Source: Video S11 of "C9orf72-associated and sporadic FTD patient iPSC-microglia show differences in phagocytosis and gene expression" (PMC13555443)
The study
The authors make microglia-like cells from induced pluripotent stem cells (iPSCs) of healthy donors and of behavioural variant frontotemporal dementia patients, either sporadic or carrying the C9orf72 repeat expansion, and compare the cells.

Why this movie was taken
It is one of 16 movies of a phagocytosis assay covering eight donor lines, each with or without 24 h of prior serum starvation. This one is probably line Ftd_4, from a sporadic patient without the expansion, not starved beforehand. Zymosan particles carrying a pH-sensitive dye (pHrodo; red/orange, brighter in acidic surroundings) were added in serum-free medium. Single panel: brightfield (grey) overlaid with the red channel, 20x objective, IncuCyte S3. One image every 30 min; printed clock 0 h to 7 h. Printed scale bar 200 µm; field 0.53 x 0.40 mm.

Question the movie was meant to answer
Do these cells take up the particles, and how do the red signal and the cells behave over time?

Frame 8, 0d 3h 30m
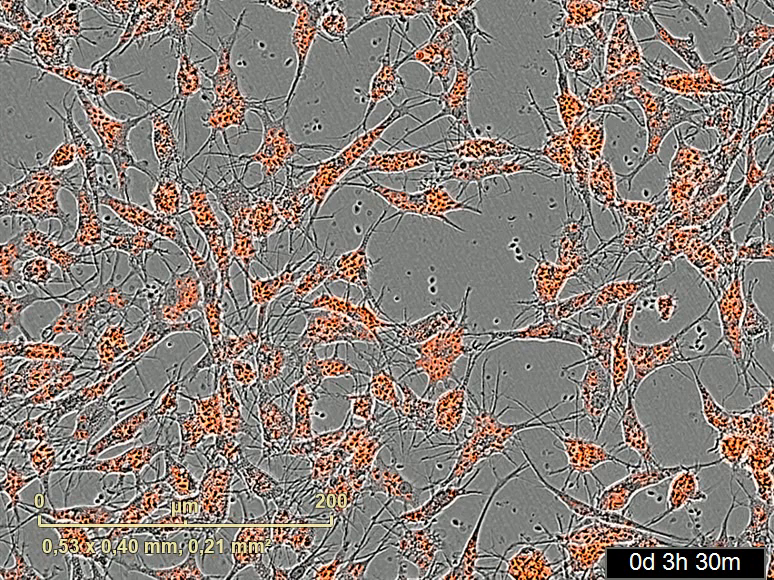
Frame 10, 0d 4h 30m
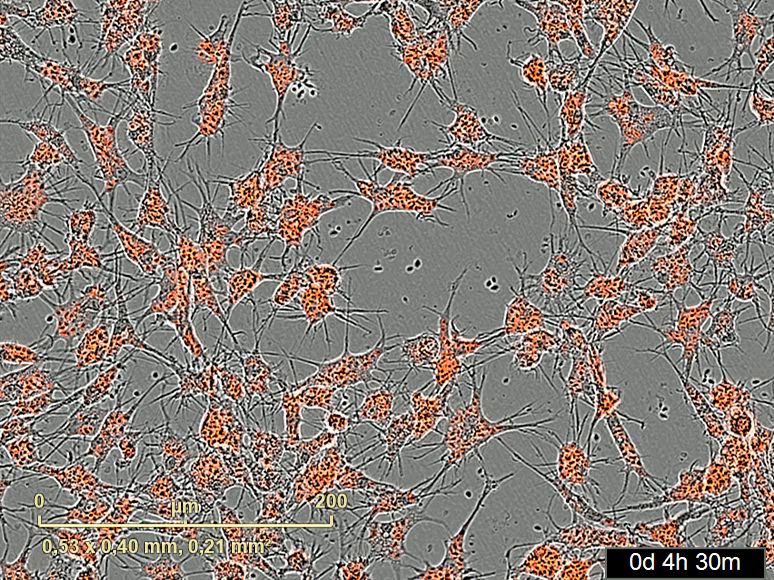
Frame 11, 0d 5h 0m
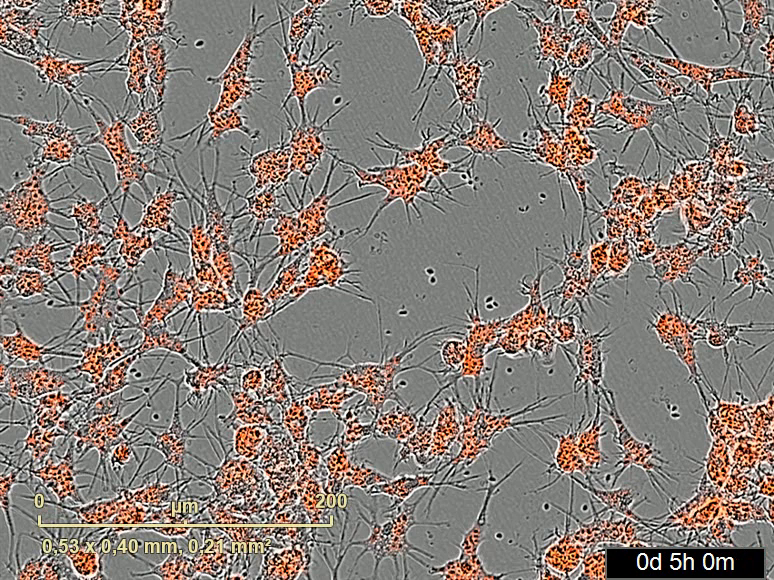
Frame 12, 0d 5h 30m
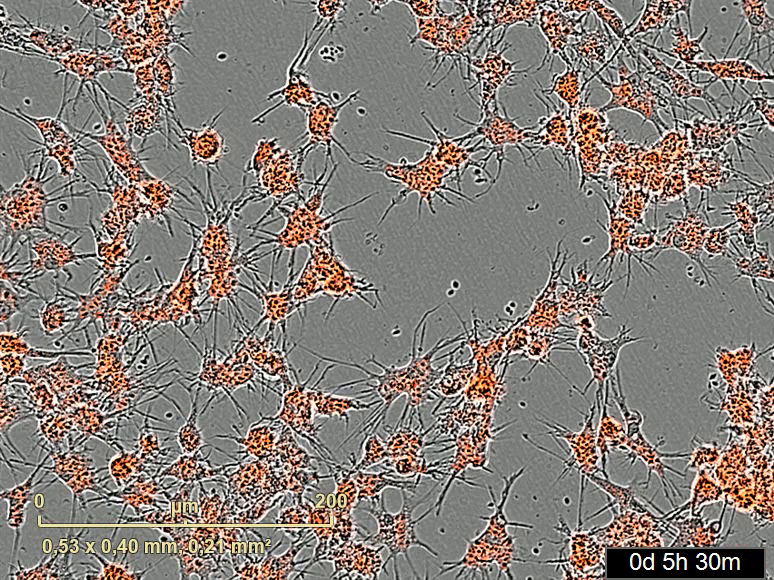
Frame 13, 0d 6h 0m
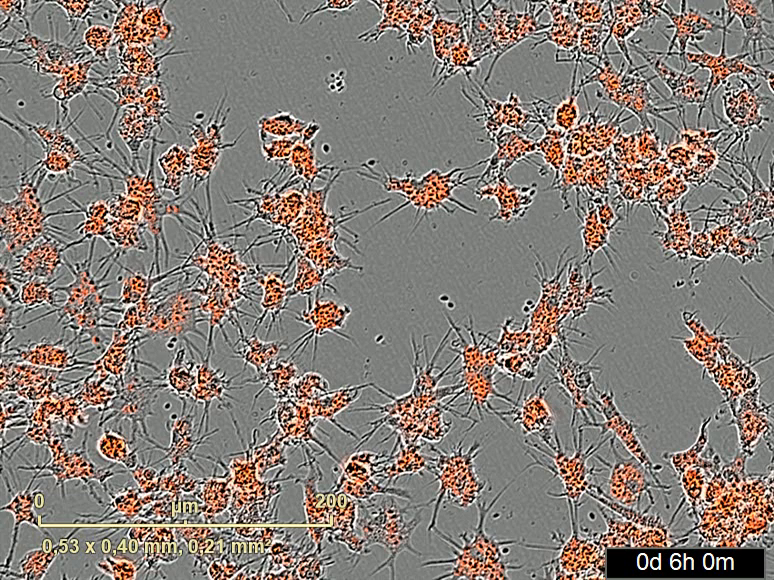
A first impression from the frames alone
Loaded cells withdraw from a spread network into tight clumps after uptake has levelled off. Seen: at 3.5 h the cells form a spread, process-linked network. From about 4.5 h they become compact, links break, and by 6-7 h they sit in dense clumps. The earlier notes put bare substrate at about a fifth of the field at 3.5 h and two fifths at 7 h. pHrodo signal stays near its plateau, so the collective change is separated in time from the main uptake. Inference: activated actomyosin contractility, homotypic adhesion induced by zymosan signalling, or failing attachment in serum-free medium could each produce this dewetting-like retraction. The background does not predict it.

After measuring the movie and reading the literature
Fed microglia spread, then pull back and gather
After taking up yeast particles, these human microglia-like cells first spread into a linked network and then, over about three hours, pull in and leave larger open gaps, strongly in two of the six movies measured and weakly in the other four.

What cannot be settled comes first. There is no visible particle-free well, no serum-containing well, no inhibitor and no viability dye, so the cause of the change below is untested.

What is seen is a two-step shape change. Cells given yeast particles spread and send out long processes until, at about 3.5 h in the main movie, little open ground is left. From about 4.5 h they shorten and draw together. Open gap rises from 0.107 of the field at 3.5 h to 0.337 at 7 h and the largest clear radius from 31 to 60 um. The first reader's figures hold, and tight groups are visible.

Much of this is a return: total bare ground was 0.52 at the start and 0.42 at 7 h. In the main movie the cells nevertheless end more unevenly placed than they began (tile CV 0.61 against 0.44). That is so in only 2 of 6 movies; the other four end equal or more even. 'Uptake has levelled off' is also only partly right: red area flattens, but the paper's integrated intensity climbs to 7 h.

I opened five other movies. Open gap and unevenness both rise from 3.5 to 7 h in all six movies, covering one control, one sporadic and one C9 donor. The rise is strong in two, both inferred unstarved and both the sparsest at the start, so density may matter.

A possible lead is that 24 h without serum beforehand weakens the contraction. All wells went into serum-free medium with the particles, an abrupt change only for unstarved cells. From 3.5 to 7 h the unstarved movie changes more in 3 of 3 pairs. But starved wells re-open earlier, and from minimum to maximum the control pair reverses (0.07 unstarved, 0.12 starved). Leftover particles in starved wells, one field each and inferred labels weaken it further. I treat it as a lead, not a result.

The paper reports rising fluorescence, then more and longer processes. It does not mention the later retraction; Fig 6A stops at 5 h with small groups not commented on. The nearest paper I opened shows iPSC-microglia turning amoeboid 4 h after bacterial particles. What is left as new is the order and timing. I judge this real in the main movie, repeated in direction, unreported here, and most likely ordinary activation-induced rounding and cohesion. Particle-free wells with and without serum, matched for density, would decide.

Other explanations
1. Acute change from 10% serum to serum-free medium at particle addition adds to contraction in unstarved wells: 25%. For: in the 3.5-7 h window the gap rise is larger in the unstarved member of 3 of 3 pairs, and body area falls in 3 of 3 unstarved (0.686 to 0.468; 0.511 to 0.434; 0.745 to 0.674) but little or not in 3 of 3 starved (0.626 to 0.607; 0.515 to 0.547; 0.706 to 0.691). Against: window-dependent. Starved wells begin re-opening earlier; from post-particle minimum to maximum the gap rises 0.12 in starved control mmc4 but only 0.07 in unstarved mmc3, so 1 of 3 pairs reverses. Body area in mmc4 scatters between 0.617 and 0.706 across frames, as large as the fall claimed for mmc3. Free particles still lying on the ground inflate early cover in starved movies. One field per condition; starvation labels inferred from file order.
2. Meal-independent handling, density or serum effect: 12%. Needs particle-free wells; these existed only for red background and are not shown.
3. Damage or failing attachment: 5%. Cells keep processes and red signal by eye, but no viability dye.
4. Jitter, focus or field sampling: 3% for the main movie. Against: progressive over six frames, seen in mmc15 too. Weak effects in the other four movies are closer to this limit.
Actomyosin, integrin adhesion: untested.

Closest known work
Nearest, opened: PMC12872402: iPSC-microglia given S. aureus particles are more amoeboid and less elongated at 4 h. Same: cell type, compaction after a microbial meal. Differs: one fixed time, per-cell shape. Left as new: the timing, spread first and retraction from about 4 h, and gap opening, with zymosan.
PMC10970235 (opened): monomeric CRP makes monocytes clump from 3 h, blocked by FAK inhibition; soluble stimulus, no meal, LPS did not do it.
PMC11928655 (opened): inflamed peritoneal macrophages held in temporary aggregates in vivo.
Abstracts only: PMC5896358 (CD13 antibody-induced monocyte aggregation); PMC6427835 (microglial process extension and retraction while engulfing myelin).
Nine searches found no paper on this sequence; only the openly licensed part of the literature, by title and abstract, was covered.

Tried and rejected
Phase-correlation drift: shifts random, unusable; low-pass red correlation weak. Connected-area clump size: network counts as one object. Red-tile unevenness at 0 h: almost no red. Patient-specific effect: rejected, the late trend is present in the control and C9 movies too. 'More clumped than before the meal' as a general claim: rejected, 2 of 6. Starvation damping as the main explanation: lowered, because it depends on the time window and on one noisy control pair. Ten of 15 other movies not opened.

